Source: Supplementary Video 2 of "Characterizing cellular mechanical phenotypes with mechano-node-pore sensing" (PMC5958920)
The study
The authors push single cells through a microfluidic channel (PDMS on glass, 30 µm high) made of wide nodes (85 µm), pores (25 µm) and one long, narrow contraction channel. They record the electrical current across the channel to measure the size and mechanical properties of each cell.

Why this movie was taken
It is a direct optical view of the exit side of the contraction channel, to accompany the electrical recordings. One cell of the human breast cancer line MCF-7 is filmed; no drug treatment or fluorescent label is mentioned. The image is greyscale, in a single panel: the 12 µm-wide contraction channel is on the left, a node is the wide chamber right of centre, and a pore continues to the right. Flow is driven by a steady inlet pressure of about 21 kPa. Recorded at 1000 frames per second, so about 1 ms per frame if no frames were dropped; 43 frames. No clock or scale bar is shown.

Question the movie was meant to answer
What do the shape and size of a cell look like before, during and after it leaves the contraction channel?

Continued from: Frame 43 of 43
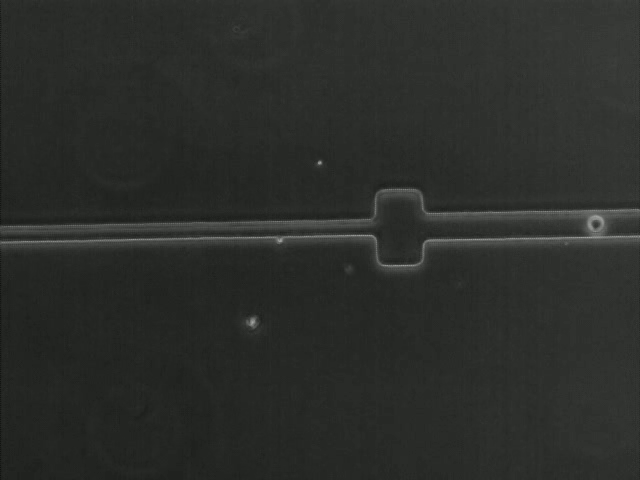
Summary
An MCF-7 cell keeps its shape through its tense actomyosin cortex, cytoskeleton and nucleus. Pressure drives it through a gap narrower than itself, and the walls impose a strain that it sheds when they end. In frames 1-17 (about 0-16 ms nominally) it slides along the constriction, about 19-20 µm long and spanning the channel, with no resolvable creep. It exits between frames 17 and 18 and is already nearly circular, about 18-19 µm across, by frames 18-19. This rounding within a few milliseconds fits passive, mostly elastic recoil and is too fast for actin rebuilding, since cortical actin typically turns over in tens of seconds (PMC6080608). The cell slows to nearly half speed around mid-node, where the stream spreads, speeds up near frames 24-26 as flow converges, and then rides the pore midline, still round, to frame 43 (42 ms nominally). Steps come in multiples of one, two and three, which suggests skipped frames. If the shortest step is 1 ms, the cell moves at about 5.5-6 mm/s, release falls near 30-33 ms and the movie lasts about 78 ms.

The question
The movie answers this partly. During confinement (frames 1-17) the cell bridges the 12 µm channel and is about 19-20 µm long, so its visible outline is only modestly elongated. While leaving (frames 17-19), it widens to a near-circle and shortens along the channel by only about 5%, roughly 1 µm. The strain was therefore probably stored largely in the vertical dimension. Afterwards (frames 19-43), it stays round at about 19 µm, with no resolvable late recovery or change in visible size. "Before leaving" is covered, but this cell's shape before entering the constriction is not shown; the study's companion movie shows another MCF-7 cell, roughly round in a pore and somewhat longer, though blurred, once inside. Vertical shape is hidden, refractile edges blur the true diameter, and uneven timing limits the recovery time to "within a few milliseconds". Even that depends on the stated frame rate: the companion cell moves about ten times farther per frame at the same stated pressure and frame rate, so the absolute clock needs confirming.

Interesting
First, allowing for skipped frames, the cell is only about 10% faster in the pore than in the constriction, although the same flow should run about twice as fast in the narrower channel. The squeezed cell probably lags, with liquid slipping past above and below it. I am moderately confident, since total flow may have risen after exit. Tracer beads around cells, with and without a wall coating, would test this.

Second, recovery seems to lack a large slow phase, which suggests strain stored mainly elastically, perhaps in cortex and keratin. Confidence is moderate for the visible outline and low for the whole cell. Faster imaging with frame timestamps and a side view, after latrunculin, blebbistatin or keratin knockdown, would separate contributions.

Third, no membrane bleb is resolved after release, so the membrane probably stayed attached to its cortex. Confidence is low, because blebs of a micrometre or so could be missed and later ones fall outside the movie. Membrane and actin labels, followed for minutes in cells with ezrin inhibited, would test it.

